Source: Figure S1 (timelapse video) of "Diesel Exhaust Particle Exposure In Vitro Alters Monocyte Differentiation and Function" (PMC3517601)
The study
The authors take monocytes from the blood of healthy people and of people with chronic obstructive pulmonary disease, let them differentiate into macrophages over 14 days with or without diesel exhaust particles (DEP), and test cell number, organelle state, surface markers and cytokine responses to bacterial stimuli.

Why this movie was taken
It is a preliminary look at freshly purified monocytes together with DEP, before the long cultures. Monocytes from healthy volunteers, purified by negative magnetic selection, are at 2.5 million per ml with 50 µg/ml DEP. Single panel, greyscale transmitted light, monochrome camera on an inverted microscope; no fluorescent marker is described, and the particles are not labelled. One image every 30 s for 60 min, about 121 distinct images, each repeated in the file. No clock is printed. The scale bar reads 20 (unit not printed, presumably µm). Representative of two donors; no untreated control is shown.

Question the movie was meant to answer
How, if at all, do monocytes and DEP interact during one hour together?

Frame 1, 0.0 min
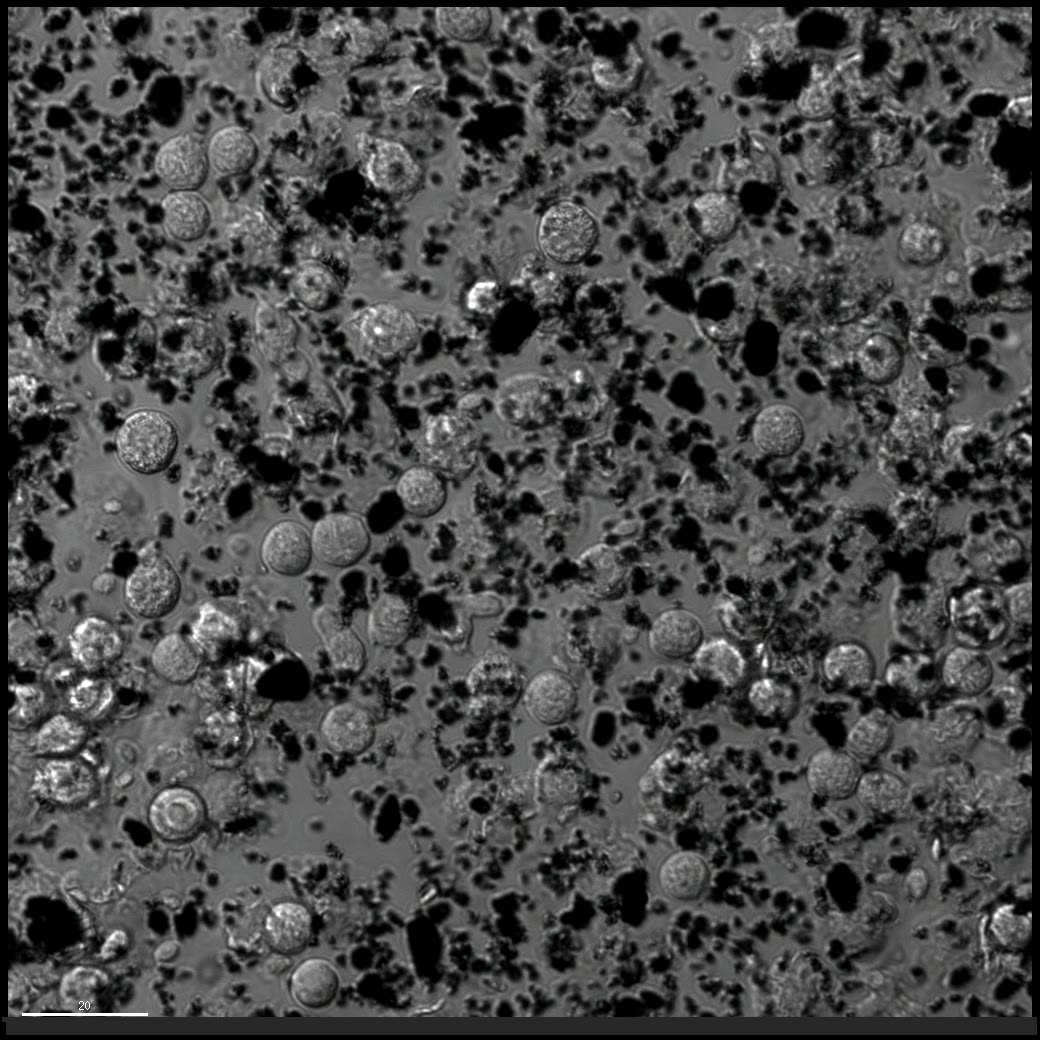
Freshly isolated human blood monocytes are sharing a dish with diesel soot, and the experiment asks whether these phagocytes seek out, bind or engulf it. Monocytes normally patrol the blood, adhere, crawl by actin-driven protrusion and swallow particles; in other work, uncoated particles are taken up mainly through scavenger receptors, while serum-coated ones can also engage complement receptors. Negative selection leaves the monocytes free of selecting antibodies, so their surface receptors should be largely unengaged.

The carbon-rich DEP absorb light and need no label: they range from micron-scale grains to clumps nearly as large as a cell, too big for easy engulfment. The cells are already in mixed states. Many are smooth, granular spheres about 8–10 µm across, as expected of monocytes that have settled but not spread, although a few could be contaminating lymphocytes or injured cells. Others are flattened and irregular, with ruffled or elongated margins, suggesting that adhesion and actin remodelling began before filming. Several of these have soot against or over them, while many grains still lie free between cells. A single projection cannot separate bound or ingested soot from soot merely lying above or below a cell; joint movement or clearance of nearby grains would be the test.

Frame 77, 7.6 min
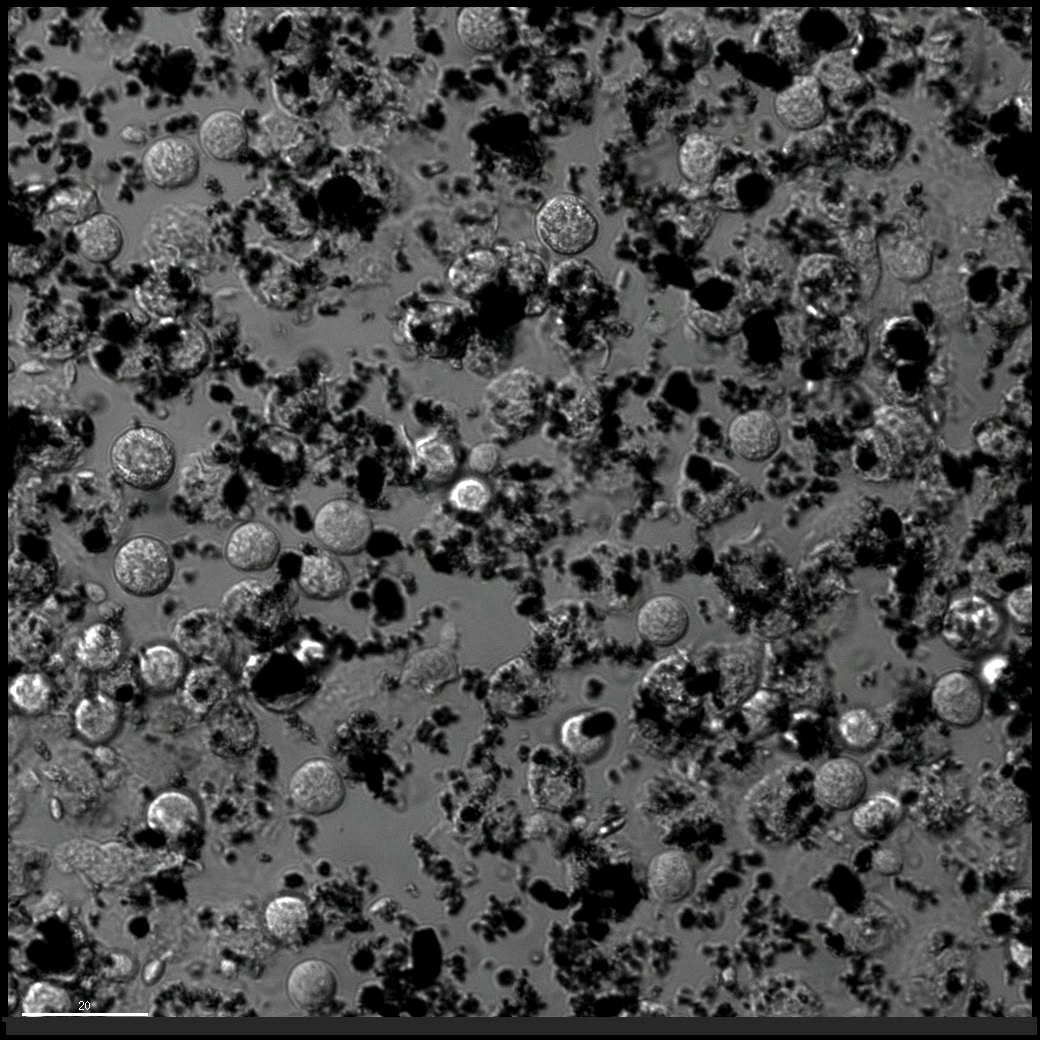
The motile monocytes are gathering the soot, and this now looks like active collection rather than chance overlap. Grains that lay scattered between cells are concentrating on irregular, granular cells, leaving soot-free lanes, while most smooth, round cells stay clean and shift only a few micrometres, in differing directions. That contrast argues against settling or bulk flow as the main cause, though soot sticking to itself could contribute. Probably, existing surface receptors hold the grains while actin-driven crawling and membrane retraction sweep them in; minutes are too short to need new gene expression.

Loading can be very quick. Above left of centre, a nearly clean cell touches a small clump at 1.5 min, seems studded with grains by 2 min, and reaches a large clump about 11 µm away by 4 min. Two or three cells already lay against that clump, which itself moves only about 3 µm, so here cells come to soot, by attraction or by chance contact followed by adhesion. Left of centre, a pale cell sends out broad lobes while carrying little soot, so motility does not require a load. Binding is better supported now, but engulfment remains unproven.

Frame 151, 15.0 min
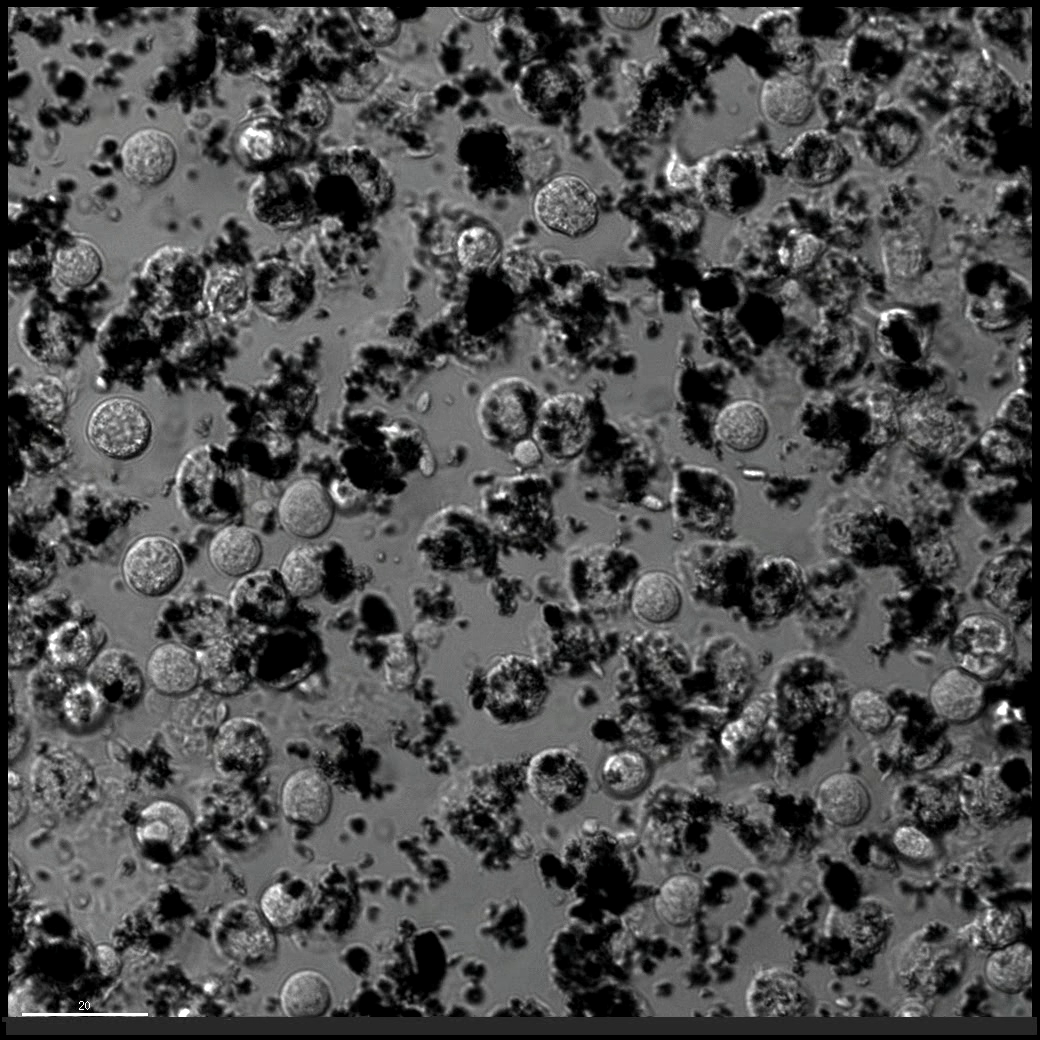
Collection is giving way to compaction: loaded monocytes are pulling soot close to the cell body, and some have probably begun to internalize it. Several spread, irregular cells have drawn in within minutes and now have sharp, rounded margins enclosing grains; one in the upper left holds a dark crescent around a paler centre, perhaps soot displaced around the nucleus. Actomyosin contraction and closing phagocytic cups could produce this, but soot packed over the surface would look similar.

Large clumps are not beyond a single cell's reach. At the left, below the middle, a cell extends its margin around a clump about 8 µm wide, and from about 11 min a thin pale rim follows most of its outline, as an engulfing or enveloping cell would. In the upper left, by contrast, cells have only rounded up against a clump that stays almost fixed.

Most smooth spheres stay clean, but not all. Right of centre, one brushes along a cell-sized clump from about 7 to 8.5 min and leaves it behind, yet by 9 min it shows a single dark grain that then travels with it. It can therefore hold soot firmly, though whether the grain is inside or on the surface is unclear.

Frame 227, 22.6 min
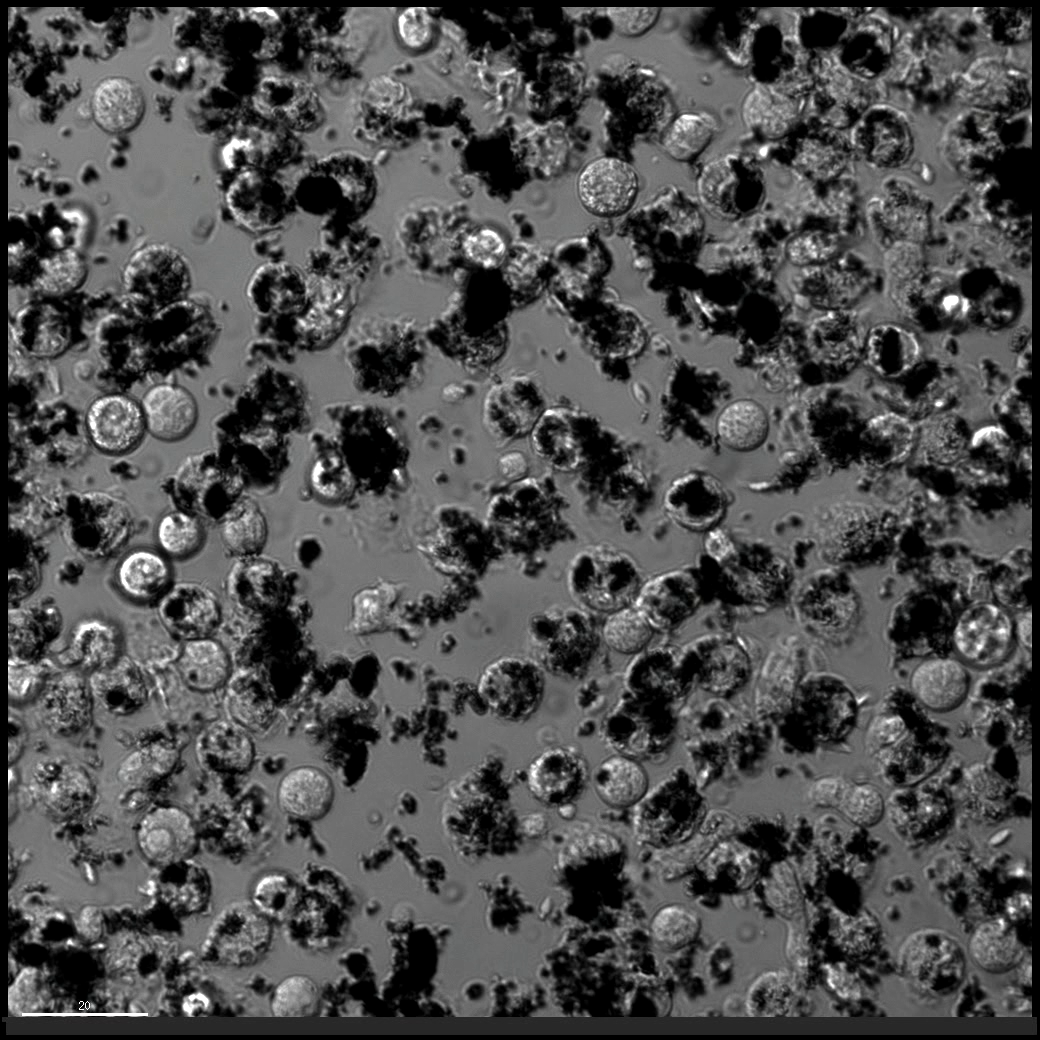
The loaded monocytes keep consolidating their soot, and uptake is somewhat better supported, though still not proven. Below and right of centre, an angular loaded cell has rounded up with its dark masses inside a clear rim, and a neighbour holds two separate masses the same way. Soot lying on the surface should more often break the outline, so phagosomes pulled inward by actomyosin are likely, although a small focus shift near 20.5 min also sharpened the rims. Elsewhere, loose chains have become compact cell-soot masses with clear space around them.

Left of centre, a pale, nearly soot-free monocyte leaves a large clump's edge, extends lobes, then contracts with a spiky margin beside a string of grains. This shows how crawling cells meet new soot, but one encounter cannot distinguish attraction from chance.

Some smooth spheres are motile. One in the upper left shifts almost 10 µm while it bulges out a clear lobe at 16.5–17.5 min and blunt protrusions at 19.5–20.5 min, then rounds up again. Such blebbing or lobe formation suggests its own cortex is moving it, not passive drift. The sphere carrying one dark grain still holds it, so that attachment has lasted about 13 min.

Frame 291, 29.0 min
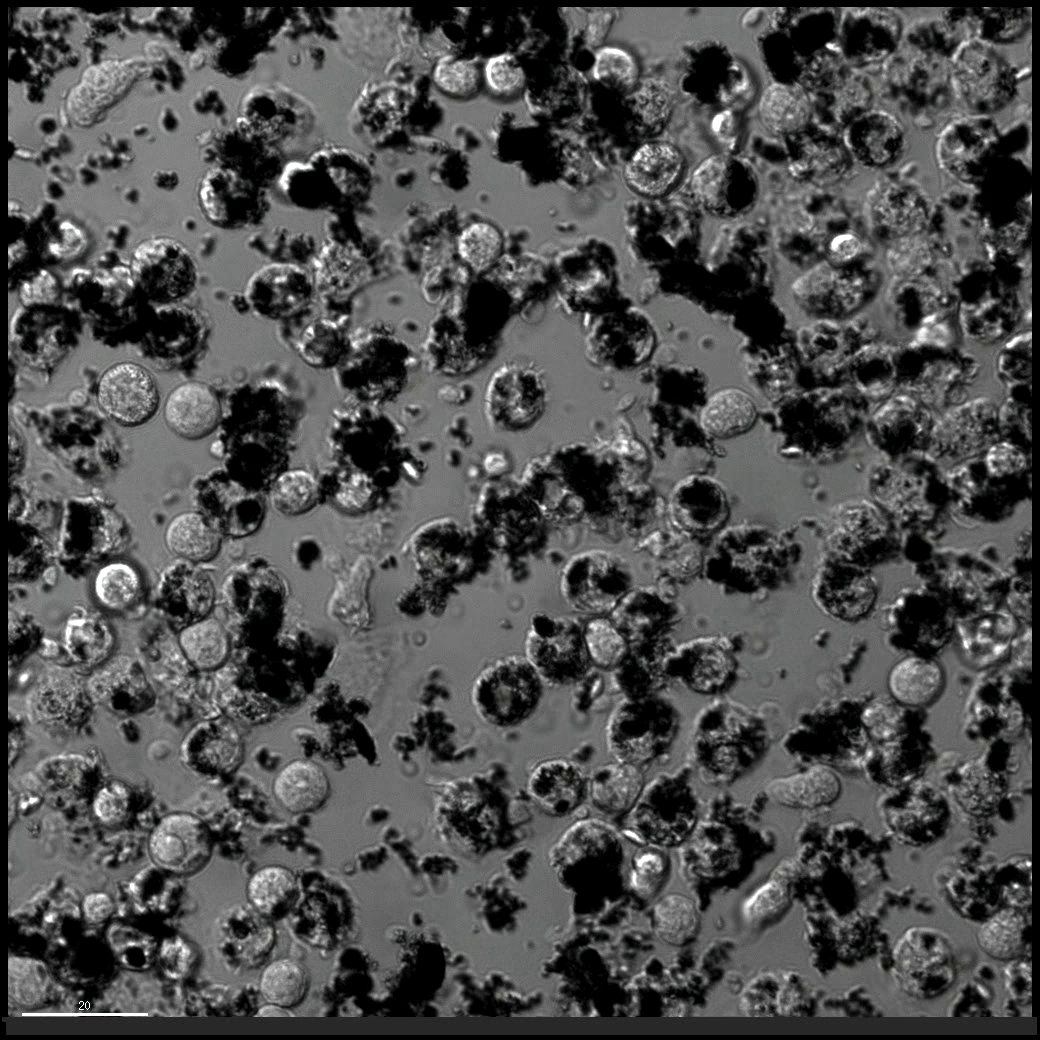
Some of the smooth, clean spheres are live cells in a resting shape that they can leave within a minute. The one at the upper left, which earlier bulged and rounded again, pushes out a blunt protrusion at 24.5 min, is elongated by 26 min, pinches into two lobes joined by a waist at 27–27.5 min, then rounds and stretches again, its narrow end now beside soot grains. Probably, cortical actin is being reorganized into a front and rear, though whether soot triggered this is unclear, and a lymphocyte could also polarize. Left of centre, a pale cell between two clumps also cycles between long and round.

The loaded monocytes meanwhile keep pulling soot in. The string of grains near the centre, which the nearly clean cell did not take, has shortened against a loaded cell, and a strand that became stretched between two loaded masses at 24–25.5 min is gone by 26 min, consistent with cell-generated tension. One loaded cell has separated from its neighbour with its soot still inside its rim, favouring firm attachment or uptake over chance overlap.

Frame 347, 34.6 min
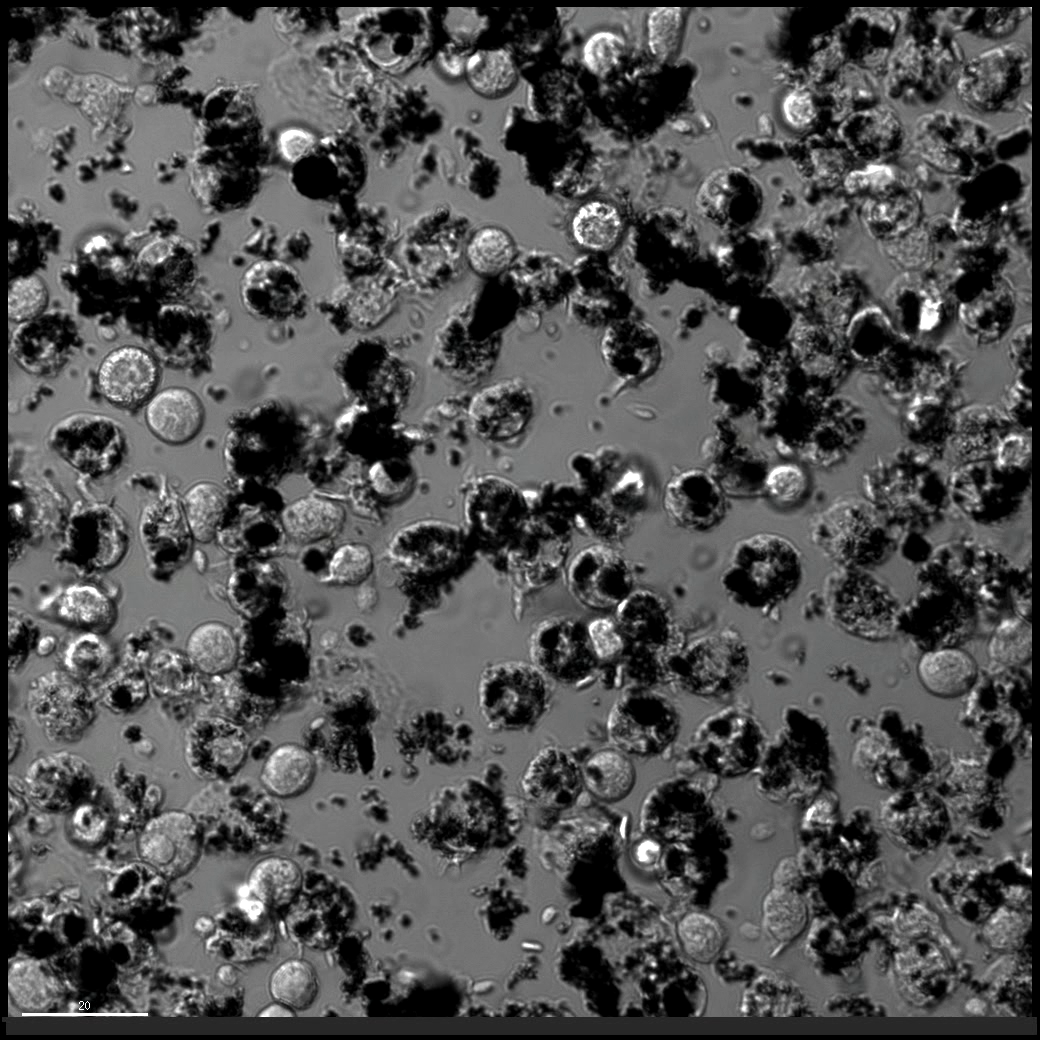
Even sizeable soot clumps can be hauled by the cells, not just approached by them. Right of centre, a pale, nearly clean monocyte crawls past a loaded neighbour toward a clump roughly a cell wide. The clump starts to creep at about 30.5 min, as the pale cell nears it, and by 33.5 min it has shifted about 9 µm to join a soot-laden cell mass, leaving clear space behind. A smooth clean cell lying between clump and mass is squeezed and ends as a bright, rounded body lifted out of focus. Probably receptor-bound soot is coupled to actomyosin contraction, although I cannot tell whether the pale cell or the loaded mass supplied the force.

Loaded cells stay mechanically active: one above the centre grows a pointed tail, resembling a uropod or retraction fibre, with its soot still inside its rim. Another, right of centre, draws loose soot into a compact ring around a paler middle, perhaps the nucleus, which favours internalization without proving it.

At the upper left, the polarized clean cell spreads into thin lobes but leaves adjacent grains uncollected, so contact and motility do not guarantee rapid uptake.

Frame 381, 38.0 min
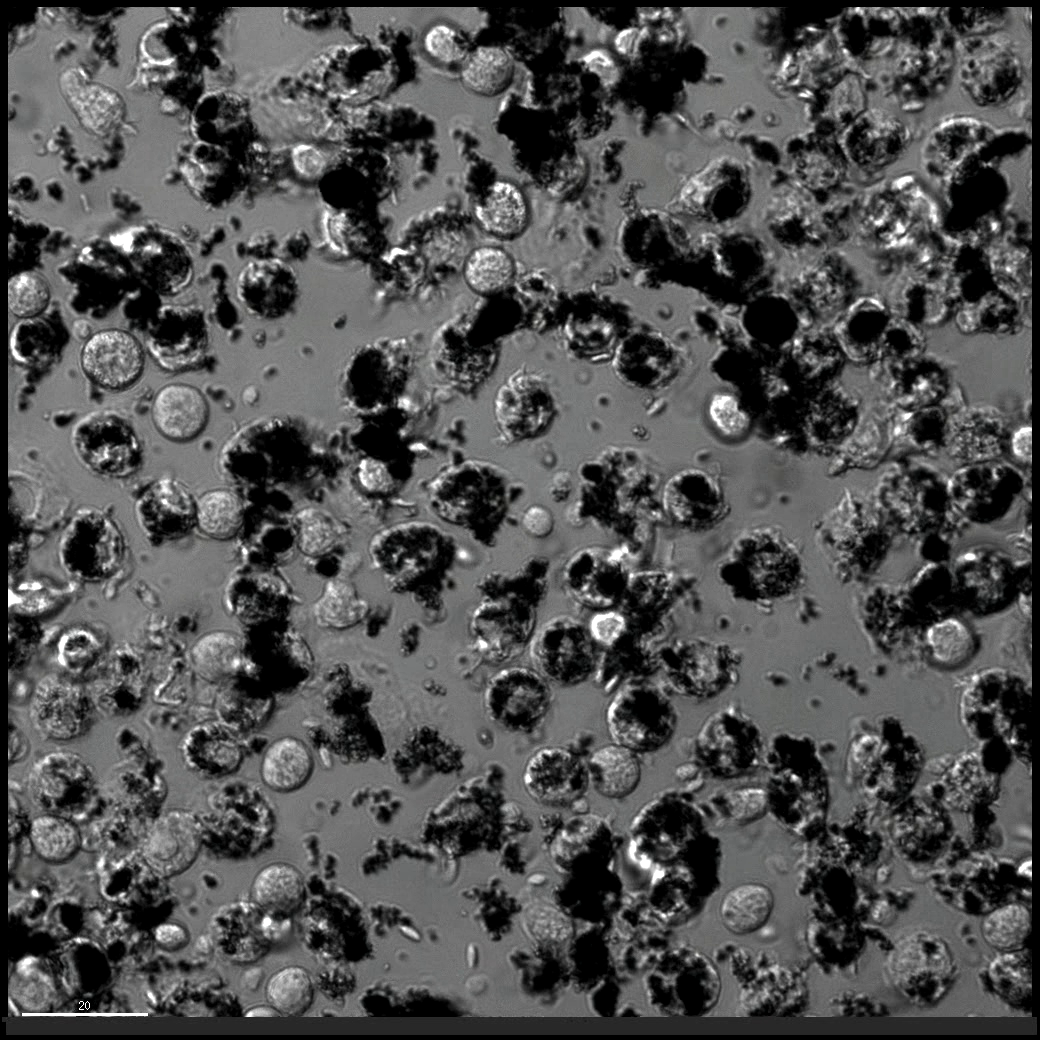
The loaded monocytes are pulling apart and keeping their own soot, so the shared aggregates described earlier are not always permanent. Just below the centre, a continuous bridge of cells and grains opens at about 36 min; by 38 min it has become separate loaded cells, each with a sharper margin. Probably cortical contraction and crawling break the weaker soot-to-soot or cell-to-cell contacts, while the grip of each cell on its own grains holds. Firm binding would suffice, but internalized soot would also behave this way.

Nearby, the cell that grew a pointed tail has retracted it and rounded up, and another loaded cell goes from oval to round with small surface spikes. Both keep their soot within the rim, so carrying it has not stopped them remodelling their cortex.

A smooth sphere above the centre travels about 15 µm, mostly before 36.3 min, then slows between soot and another clean cell that barely moved. Bulk flow is therefore unlikely, but weak motility or a tug from unseen contacts remains possible.

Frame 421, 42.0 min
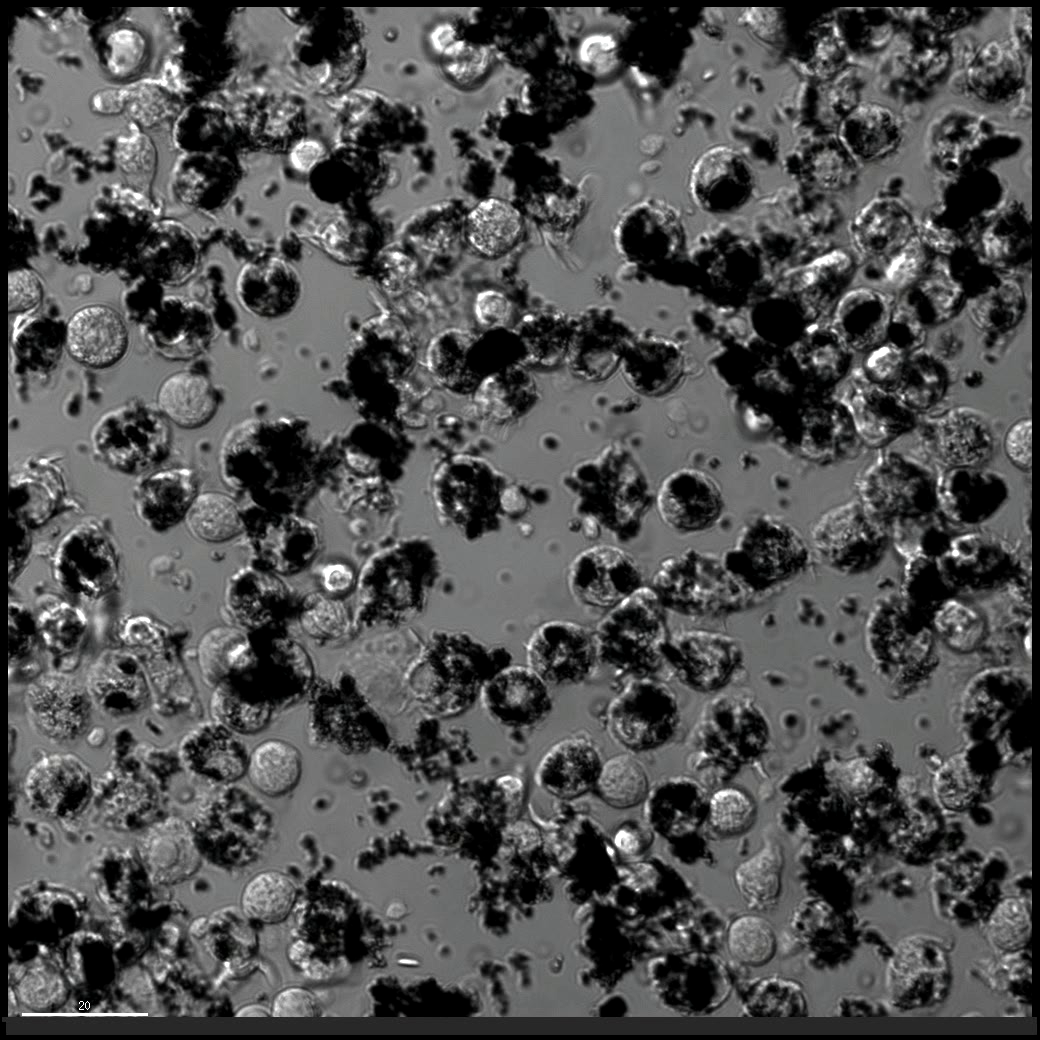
The loaded monocytes still crawl and gather soot, so the separation I described at 38 min is only one phase of a cycle of parting and regrouping. Just below the centre, a loaded cell holds its place until about 39 min, then travels roughly 8–10 µm with its soot and ends among grains and loaded neighbours. Loose grains in its path are no longer separate, though a pale cell also reached that spot and may have taken them. To the right, loaded cells again bridge a gap, and a lone cell above the centre has joined a soot-laden chain.

Right of the top centre, a tapered loaded cell becomes a sharp sphere with its dark mass inside the rim. Probably its cortex contracted around internalized soot, but a bound clump remains possible.

At the upper left, two pale, nearly clean cells now show narrow tails. Left of centre, others lobe, stretch and round within a minute. Actin turnover thus stays fast, yet motility alone still does not ensure uptake.

